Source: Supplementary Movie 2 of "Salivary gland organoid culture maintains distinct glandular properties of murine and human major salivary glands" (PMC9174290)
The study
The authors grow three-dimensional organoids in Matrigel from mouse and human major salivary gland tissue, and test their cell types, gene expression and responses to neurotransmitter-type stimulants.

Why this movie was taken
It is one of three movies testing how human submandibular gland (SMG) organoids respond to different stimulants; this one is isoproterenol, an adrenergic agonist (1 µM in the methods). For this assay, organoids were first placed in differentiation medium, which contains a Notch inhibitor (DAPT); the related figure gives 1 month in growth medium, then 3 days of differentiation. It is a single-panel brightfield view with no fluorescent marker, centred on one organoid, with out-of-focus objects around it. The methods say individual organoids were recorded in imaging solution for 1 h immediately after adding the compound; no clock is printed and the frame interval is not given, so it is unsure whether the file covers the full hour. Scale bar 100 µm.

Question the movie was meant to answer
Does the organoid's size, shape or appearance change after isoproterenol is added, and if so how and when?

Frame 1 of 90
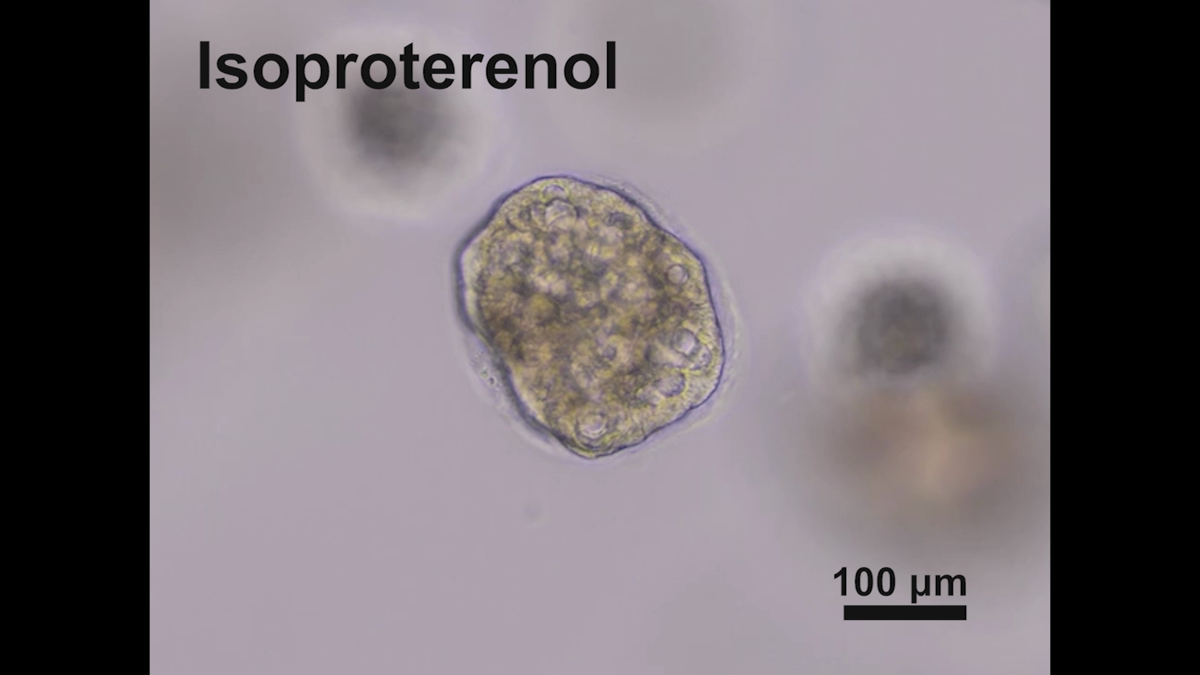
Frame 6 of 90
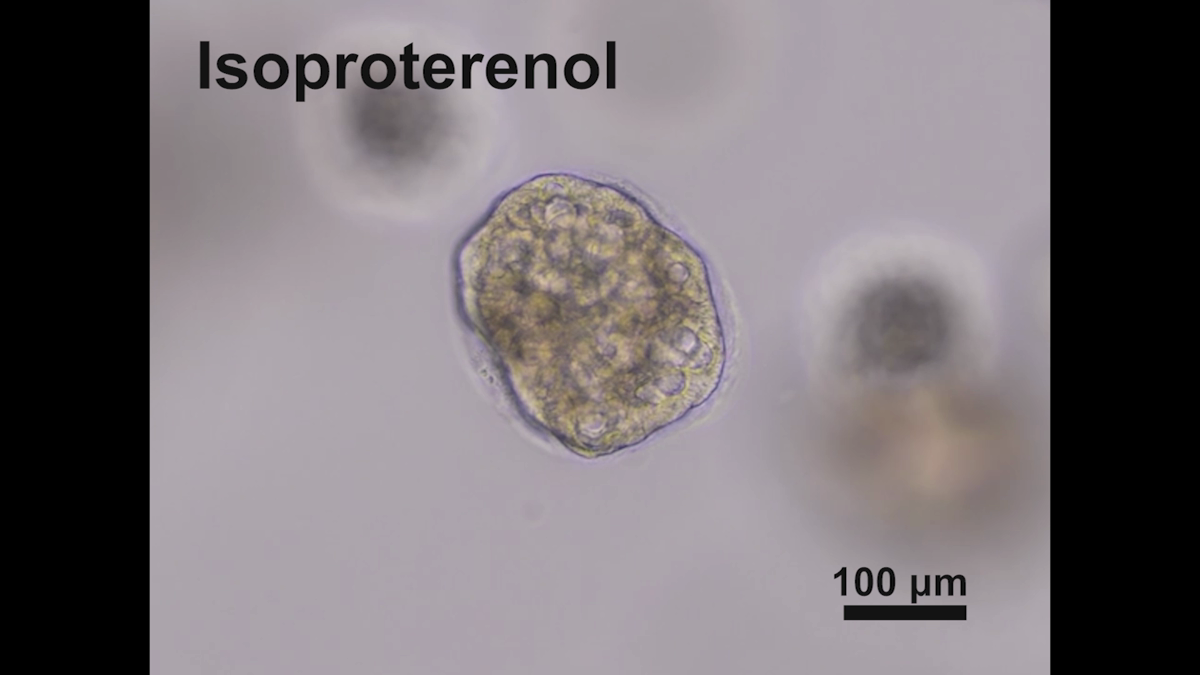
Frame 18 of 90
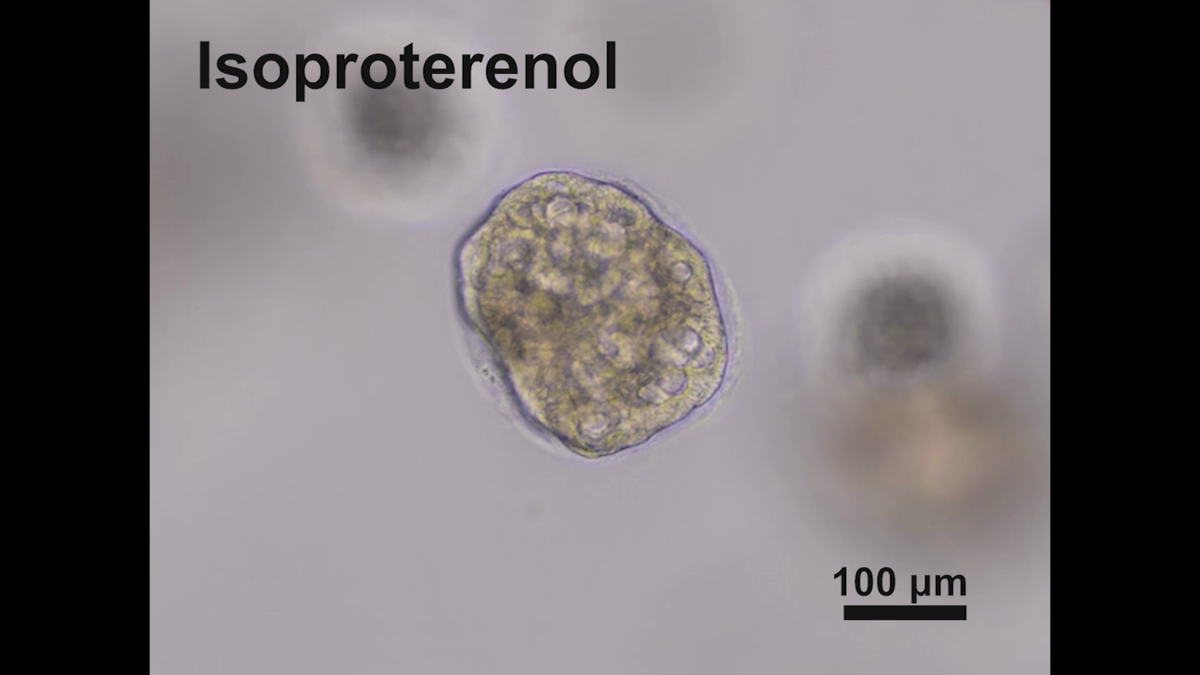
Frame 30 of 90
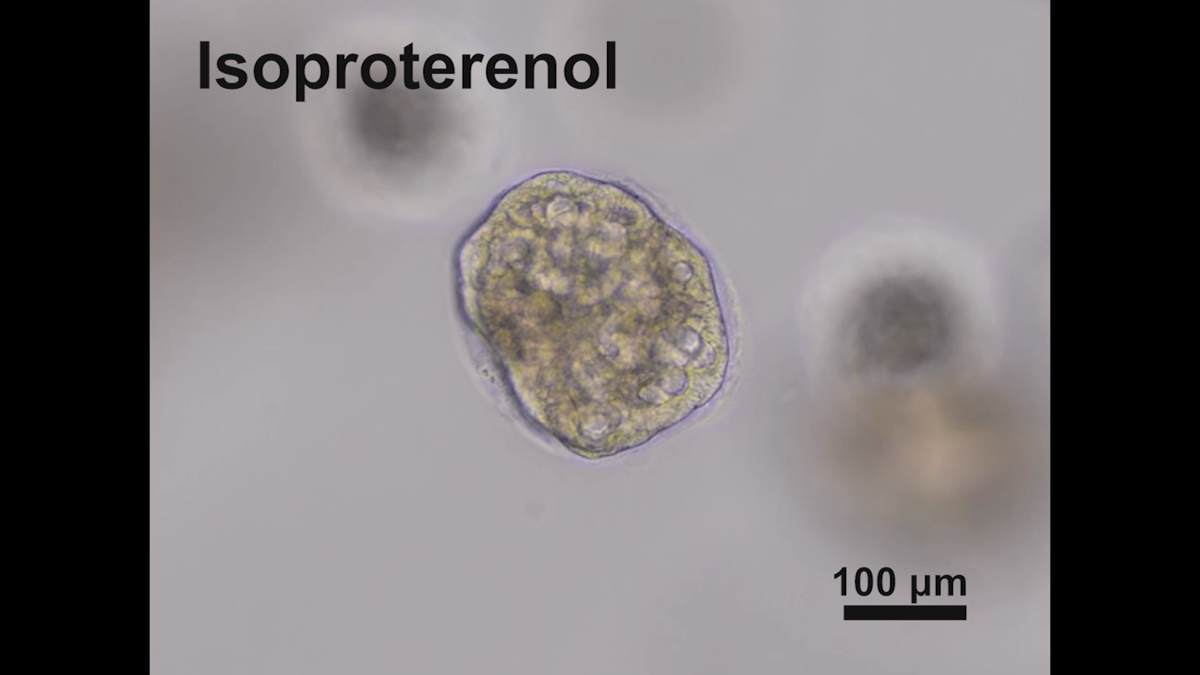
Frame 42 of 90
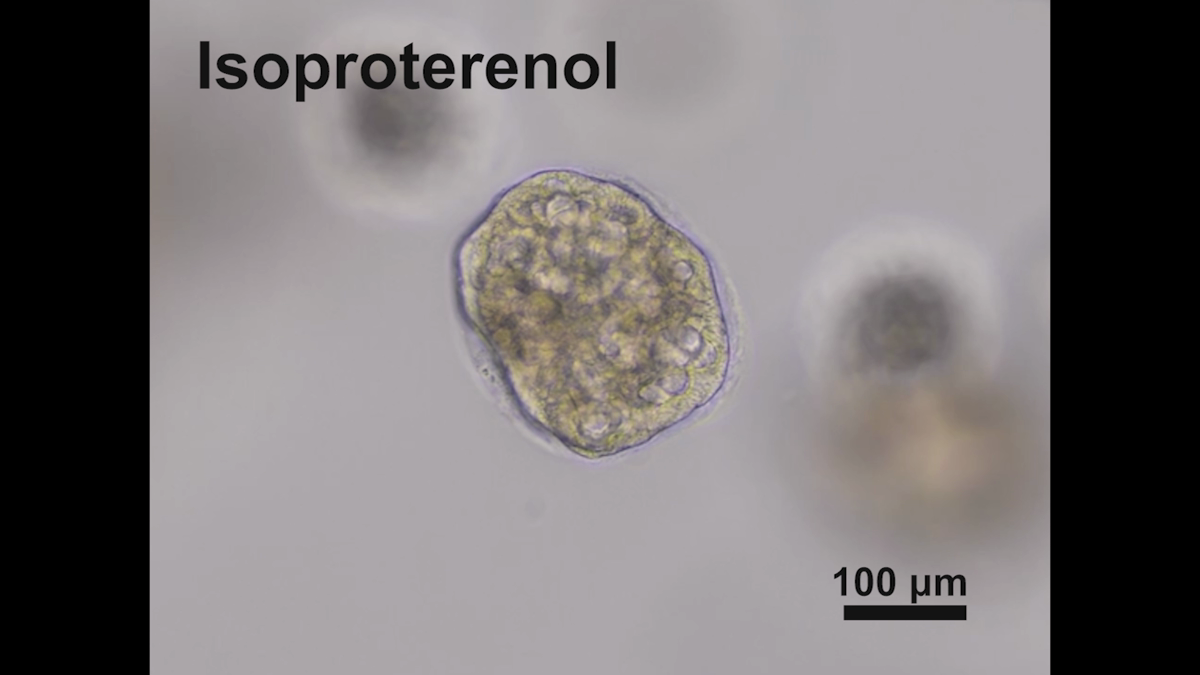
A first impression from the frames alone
Swelling has a fast start, a slow middle and a renewed rise that has not levelled off by the last frame. Measured in the frames: about 1.6% in diameter by frame 18, 2.5% by frame 42, 3.7% by frame 66 and 6% by frame 90, with the last interval about as fast as the opening. One agonist acting on receptors that desensitise would more simply give a rise and a plateau (established knowledge). Inference: two processes may be stacked, an early even volume adjustment to the imaging solution and a later fluid accumulation. Alternatively, one response may become self-reinforcing as small lumens open, tight junctions mature, transporters reach the apical surface or the wall and Matrigel yield. The assay may also stop before the response peaks. There is no pre-drug period, and even frame spacing is assumed.

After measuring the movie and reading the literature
One gland organoid swells fast, slowly, then fast
The one human salivary organoid filmed with isoproterenol swelled quickly, nearly paused, then swelled quickly again up to the last frame, with the later growth concentrated in its small internal cavities; whether the drug caused either stage was not tested.

Untested first: these files hold one isoproterenol organoid, with no vehicle movie, baseline, blocker or timestamps. Nothing here shows that the drug causes either stage.

The first reader's curve is real in that organoid. Rim tracking over 90 frames gives diameter growth of 1.5, 2.3, 3.5 and 5.9% at frames 18, 42, 66 and 90, and whole-organoid registration agrees. Growth slows from 0.093 to 0.028 %/frame and ends at 0.110; a line or one exponential fits far worse than a saturating term plus late ramp, and 6 of 6 diameters show fast-slow-fast. Fixed distances in the field barely change, so magnification is not the cause. The rates are per frame; uneven intervals could still alter the curve.

What I add is where growth happens. Late, in frames 73-90, visible lumens gain 7-8% in area while peripheral tissue outside them gains about 1% or less; the method recovers a known even expansion. Relative lumen growth rises from frames 18-42 to 66-90 in 4 of 4 lumens. This shift compares sizes at the same instants, so it does not depend on the clock.

The early stage is less clear. Optical flow says tissue outside the lumens expanded at least as much as the lumens (4-5 against about 3%), then stopped. But single-lumen fits go the other way: 3 of 4 lumens grew as fast as or faster than the organoid in frames 1-18, and lumen B was as fast then as at the end. So early growth is mixed, not wall-only. Focus and stage were also settling.

The pattern appears in 0 of 2 other movies: carbachol swelling decelerates, VIP swelling peaks and falls. These are different drugs. In the main movie 0 of 3 blurred neighbours show the whole course; one speeds up late, which focus drift could give. A compact neighbour in the VIP movie rose about 1.2% and relaxed, as a handling effect might.

Best inference: an early saturating volume change of unknown cause, then filling of small lumens. The paper's vehicle still shows compact organoids and its isoproterenol still many-lumened ones, which favours secretion for the late stage. The paper reports swelling only in what I read. The nearest opened work, forskolin swelling of gallbladder organoids, gives no such sequence in the passages read. Vehicle, baseline, timestamps and replicates are needed.

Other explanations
1) Uneven frame spacing: not excluded for the shape of the outline curve; it cannot explain the site shift. 90, 91 and 91 frames would fit about 40 s over 1 h (inference). About 0.1 as full cause. 2) Focus or magnification: neighbours change apparent size in opposite directions (+5.7, -8.8, +9.6%), so focus did drift; distances are nearly fixed and rim and interior agree. Most dangerous for the early 1.5%. About 0.1-0.15. 3) Early stage is adjustment to the imaging solution, temperature or handling: no baseline. A compact VIP-movie neighbour rose 1.2% by frame 6 and fell to about 0.3% by frame 22, for; the CCh wall ring did not expand, against, but that ring was fixed in place while the lumen grew, so it is weak. About 0.4 for the early stage. 4) Early stage is drug-driven cell swelling or growth of lumens too small to resolve: about 0.4; early growth in lumens B-D leans to a lumen share. 5) One self-reinforcing lumen response (opening lumens, yielding wall or gel): explains the late speed-up, not the early slowing; about 0.3 as the mechanism of the late stage. 6) Desensitisation predicting a plateau: weak, because size integrates secretion (inference).

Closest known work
Nearest opened: PMC9171199 (passages read), human gallbladder organoids, forskolin, about 10% growth at 1 h; same: cAMP-agonist swelling over an hour; differs: cystic, other organ and drug, no fast-slow-fast or site-of-growth account in the passages read. PMC9174290 (source, passages): same movie, swelling only. PMC10937908 (opened, passages): separates lumen area from total area in forskolin swelling of intestinal organoids; no early tissue stage in the passages read. PMC8397473 (opened, passages): VIP enlarges microlumens of mouse SMG organoids over 2 days. PMC8581054 (opened, passages): isoproterenol on human salivary organoids, Notch and differentiation. PMC12238380 (not opened, abstract only): lumen nucleation and fusion. Left as new: the per-frame fast-slow-fast curve and the late concentration of growth in small lumens, in one organoid.

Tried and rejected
First polar unwrap had a wrong centre, discarded. Lumen similarity fits have correlation down to about 0.77-0.86 by frame 90, so exponents are supporting evidence only, including where they go against the wall-first reading. Neighbour R not counted as a repeat because it is defocused. Debris scale fits too noisy. Direct VIP registration correlated poorly (0.56-0.81); chained version used. For CCh, the saturating-plus-ramp fit beat one exponential for the lumen (BIC -415 vs -397) but without a late speed-up in the slopes, and failed to converge for the organoid. One script returned nothing; a reduced version ran, dropping the finer neighbour test. No wall-versus-lumen test was made in the VIP movie. Seven searches of titles and abstracts found no matching two-stage account; absence is limited to open papers.

